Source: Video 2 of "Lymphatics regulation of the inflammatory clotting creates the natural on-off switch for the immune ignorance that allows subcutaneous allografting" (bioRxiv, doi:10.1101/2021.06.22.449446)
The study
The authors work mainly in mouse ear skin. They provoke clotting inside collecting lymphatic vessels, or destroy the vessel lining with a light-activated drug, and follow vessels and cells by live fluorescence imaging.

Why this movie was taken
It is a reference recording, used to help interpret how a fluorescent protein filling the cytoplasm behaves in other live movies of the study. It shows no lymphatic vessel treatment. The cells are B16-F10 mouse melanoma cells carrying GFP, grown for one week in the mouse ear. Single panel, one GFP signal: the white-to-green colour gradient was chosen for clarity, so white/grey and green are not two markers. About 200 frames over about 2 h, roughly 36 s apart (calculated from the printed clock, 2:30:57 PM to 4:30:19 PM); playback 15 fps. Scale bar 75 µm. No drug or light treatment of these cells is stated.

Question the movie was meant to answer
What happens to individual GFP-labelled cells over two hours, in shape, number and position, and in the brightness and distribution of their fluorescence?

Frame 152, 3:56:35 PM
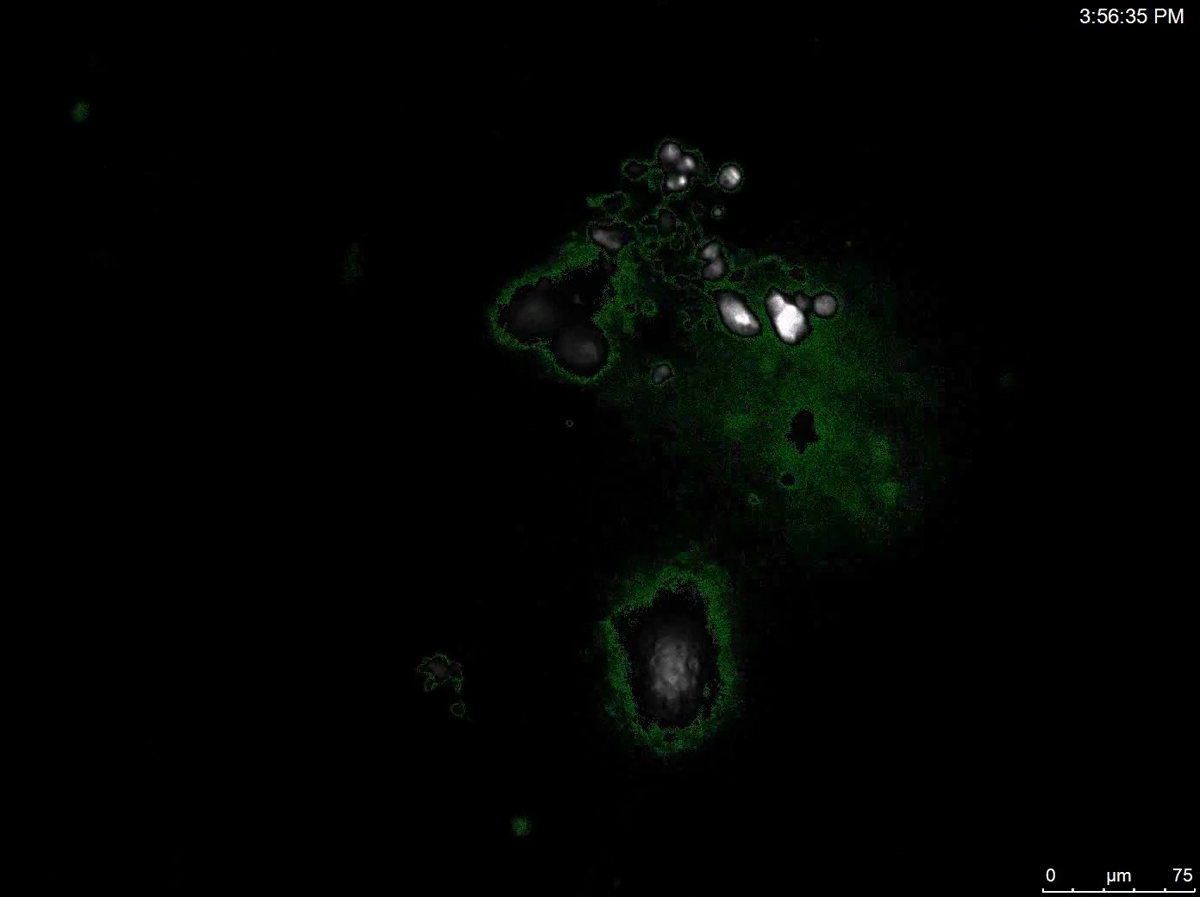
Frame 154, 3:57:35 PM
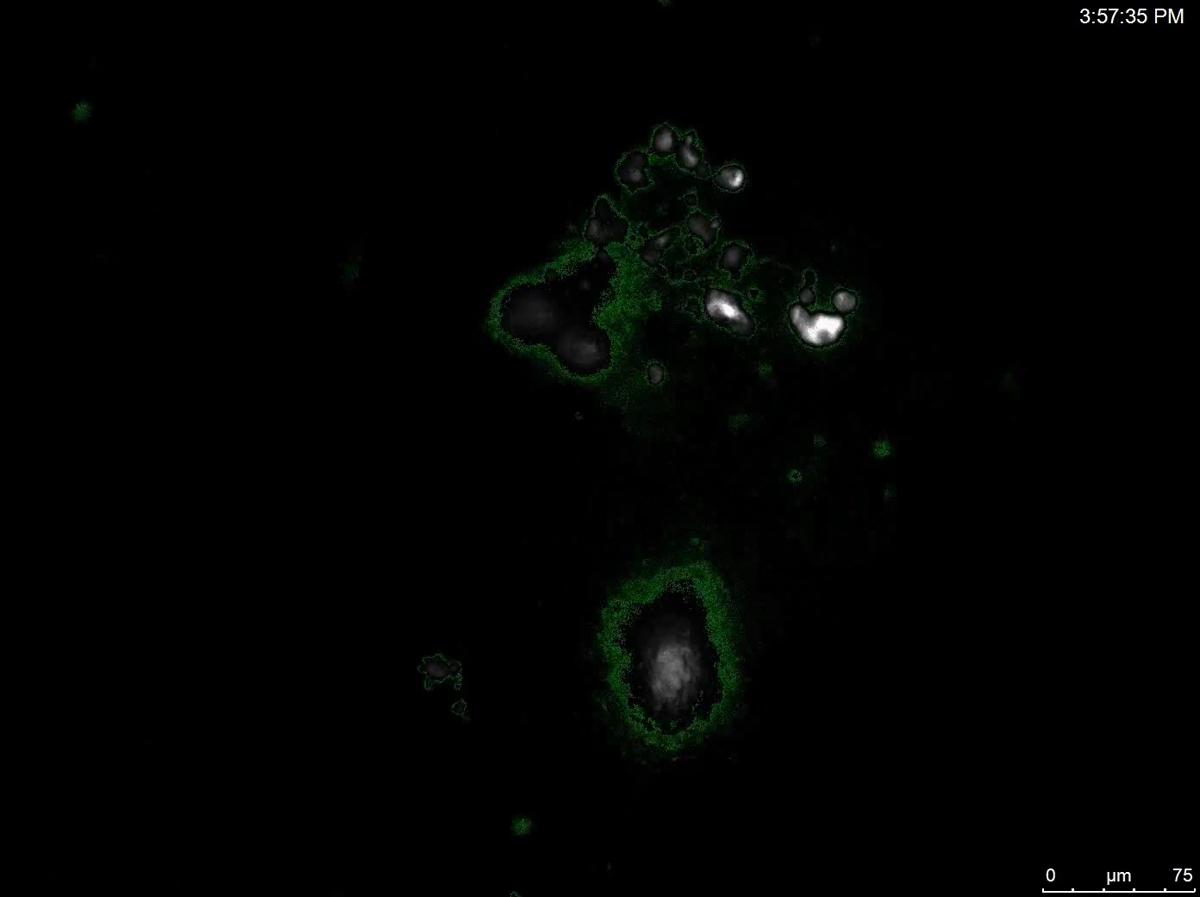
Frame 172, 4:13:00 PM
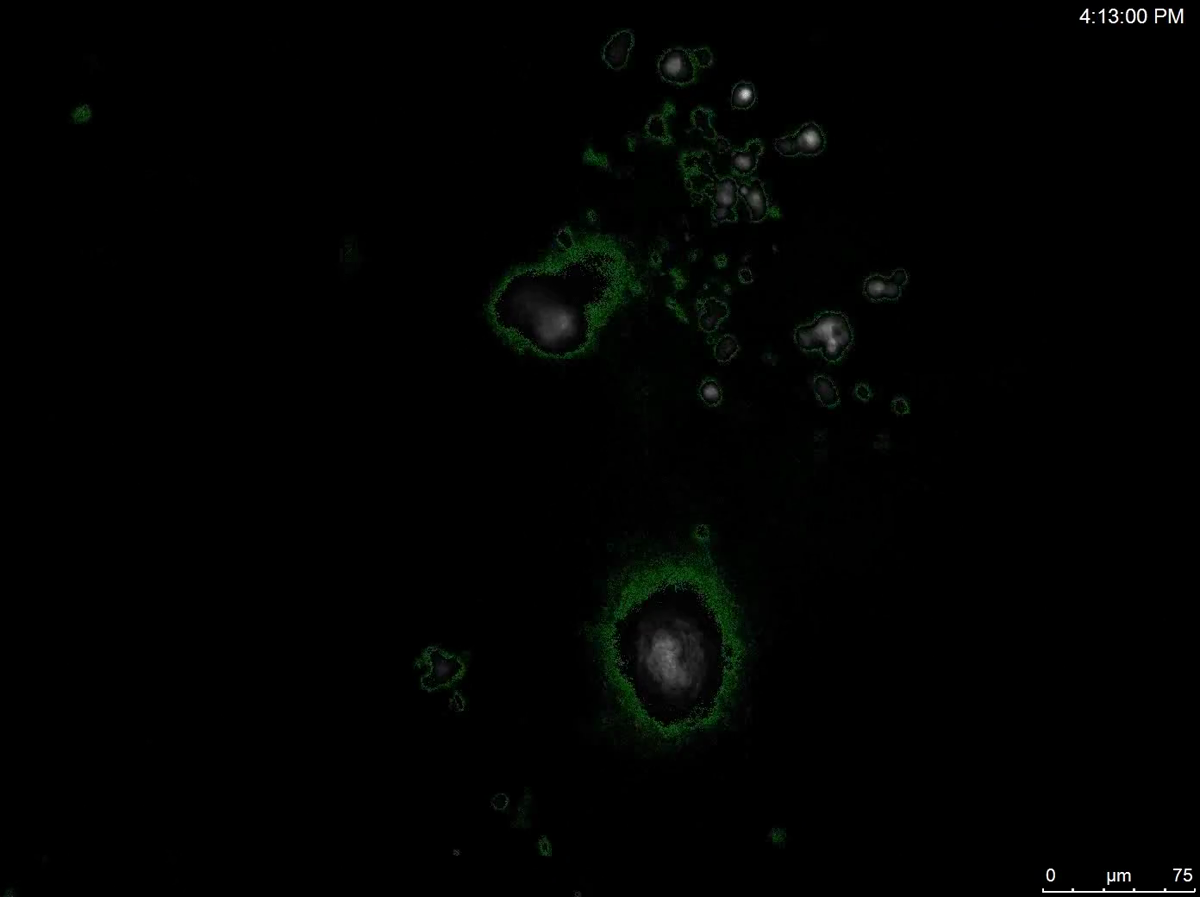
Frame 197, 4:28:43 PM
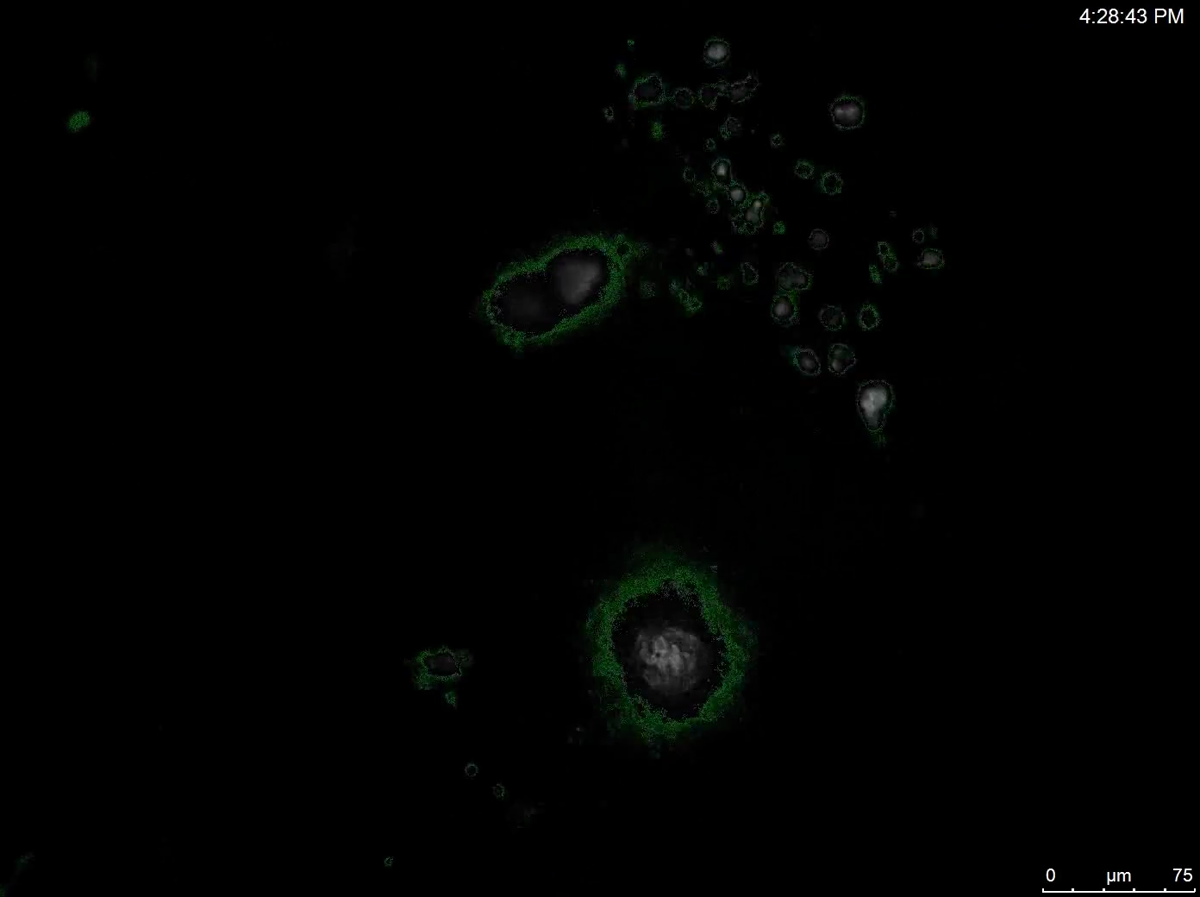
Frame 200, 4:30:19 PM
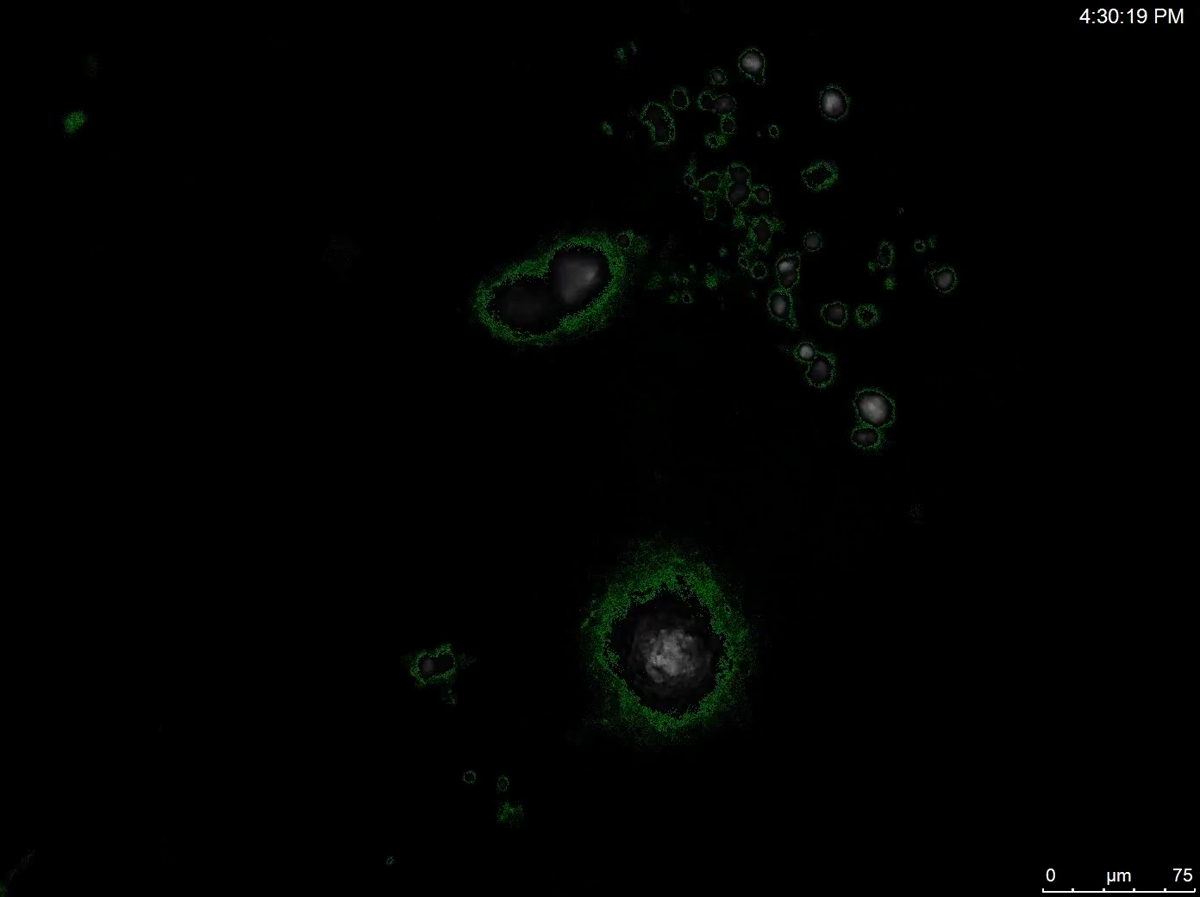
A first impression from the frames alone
About 40 dim bodies of similar, leukocyte-like size may exceed the volume of the cell that broke up. Seen: late bodies are mostly rounded, often about 10 µm across at their outline, increase from roughly 15 to 40 and move separately. Known: a dying cell can only divide its volume. Inference: tens of spheres about 10 µm across would total several times a compact parent whose outline was only a few hundred µm². If sizes are not inflated by blur and the low display threshold, many of these must be host cells carrying a little GFP, so number would report spread of tumour protein among phagocytes, not fragmentation.

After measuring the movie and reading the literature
Few melanoma debris bodies move like cells
About forty faint glowing bodies surround a melanoma cell after it broke up; their apparent size cannot show that they outgrow that cell, and only a few of them clearly travel faster than passive drifting, so whether any are host scavenger cells remains untested.

What decides this finding could not be tested: there is no host marker, no depth stack and no second movie of these cells. This is one break-up in one recording.

A GFP melanoma cell in mouse ear skin breaks up while its sibling bursts. The first reader noted about 40 dim, leukocyte-sized bodies and argued that their volume exceeds the parent's, so many must be host cells.

The bodies are there. Counts rise from 10 clumped objects at frame 160 to about 40, with a median outline of 10.8 µm at frame 200. They span 7-16 µm rather than one size. And 32 faint, smaller bodies were already in view at frame 1, so not all are new.

The volume argument does not hold as evidence. The green outline marks a very low signal, 4-7 µm outside the saturated sibling's edge. Raw sums reach 53,000 µm3; trimmed sums are 10,000-31,000 against 8,200-15,700 for the parent, from no excess to nearly fourfold, with 41-73% in five objects. GFP in the field falls from 138,000 to 63,000 units while a neighbour stays steady. Dilution, acid quenching or loss from the plane would all do that, so it does not identify uptake.

Motion gives a narrower clue. One bright body leaves the dying cell and travels about 86 µm in 6.5 min, reshaping and turning back, beside a dot that moves 2 µm. Late, 5 of 16 long tracks exceed twice the diffusion limit for their outline size, but only 2 of 16 with a generous radius; one large body folds and stretches. Steps do not fall with size (n=104), though reshaping enlarges the steps of large bodies.

Against host cells: most tracks and the pooled displacement are compatible with passive spread; the smallest bodies match it exactly; and the sibling, a known tumour cell, itself moved 45 µm in the same minutes. Motility therefore marks activity, not host identity.

The source paper reports the break-up and calls such dispersal Brownian. Its statement that the bodies are as bright as the mother does not fit the late frames. Skin macrophages that nibble and contain B16-F10 protein are known from labelled hosts (PMC13193709), so host uptake would be a new case of a known kind.

Verdict: number partly confirmed; volume inference undecided; activity seen in a few bodies; host identity untested, about 0.4 for any and 0.12 for most. A labelled-leukocyte host with depth stacks would settle it.

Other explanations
1. Fragments of the dying cell, sizes inflated by display and blur (0.6 as the main source of the bodies). For: outline 4-7 µm outside a saturated edge; corrected volume can equal the parent; GFP falls; stepwise splitting visible. Against: dim flat interiors suggest that dim outlines are less inflated than bright ones; upper corrected sums are 2-3.8 times the parent.
2. Passive Brownian spread, the authors' wording for Video 1 (0.5 for most small bodies, 0.15 for the large). For: MSD near linear; 11-14 of 16 tracks within twice the limit; bodies of 4-8 µm step 3.6 µm, equal to the water limit. Against: 16-24 µm bodies step 5.4 against 2.0 expected, partly centroid jitter; dermis is stiffer than water (established knowledge).
3. Contractile or motile tumour-cell pieces (0.5 for the bright moving body). For: it leaves the parent at parental brightness, about 19 µm wide, and the sibling tumour cell also moved 45 µm. Against: net 13 µm/min is fast for a melanoma cell (established knowledge).
4. Flow or drift in a fluid pocket (0.15). For: the sibling and one small body (41 µm net over 12 usable steps, perhaps an identity swap) also moved. Against: reversals; static references beside them.
5. Pre-existing faint host cells or debris coming into focus (0.5 as a contributor). For: 32 at frame 1. Against: the rise is centred on the dying cell; reference cells show no large focus change.

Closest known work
Nearest: PMC13193709 (opened by keyword): intravital imaging of B16-F10-mCherry in mouse skin with green LysM cells; macrophages engulf tumour cells by 'hugging' and 'nibbling' from day 1; mCherry-containing LysM+ cells imaged at day 7. Same: cell line, skin, tumour age, tumour protein inside host cells. Differs: host cells are labelled; no count or volume of bodies after one spontaneous break-up. Left as new here: only the count, size range and motion of bodies from one unlabelled event.
PMC9691348 (opened): tfRFP-B16 cells in liver of non-immunised mice give membrane-coated particles of about 4 µm, others lose signal without particles. Same: two fates. Differs: liver, circulating cells.
PMC4358226 (opened): subcellular (<5 µm) B16.F10-tdTomato particles beside or inside CX3CR1+ macrophages. Differs: lymph node.
PMC12716991, PMC8161413 (trogocytosis; not opened, search abstracts only).

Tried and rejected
Half-maximum size from the pixel maximum (3-4 µm, sum 800-2,300 µm3) was rejected for dim bodies: the maximum is a whitish speckle on the drawn outline (isolated dim bodies: peak 48, centre mean 12). The blur simulation is a guide only, because its matched peak came from that faulty maximum and the display offset is unknown. One run returned no output, redone in a check. Focus or gain change at the 4:00-4:09 gap: the reference cell varies 37-48, so it does not explain the dimming. Two of five bystander tracks in a check are unreliable (2 and 12 usable steps). My earlier draft put host involvement at 0.55; the per-track count (2-5 of 16) and the moving sibling lowered it.

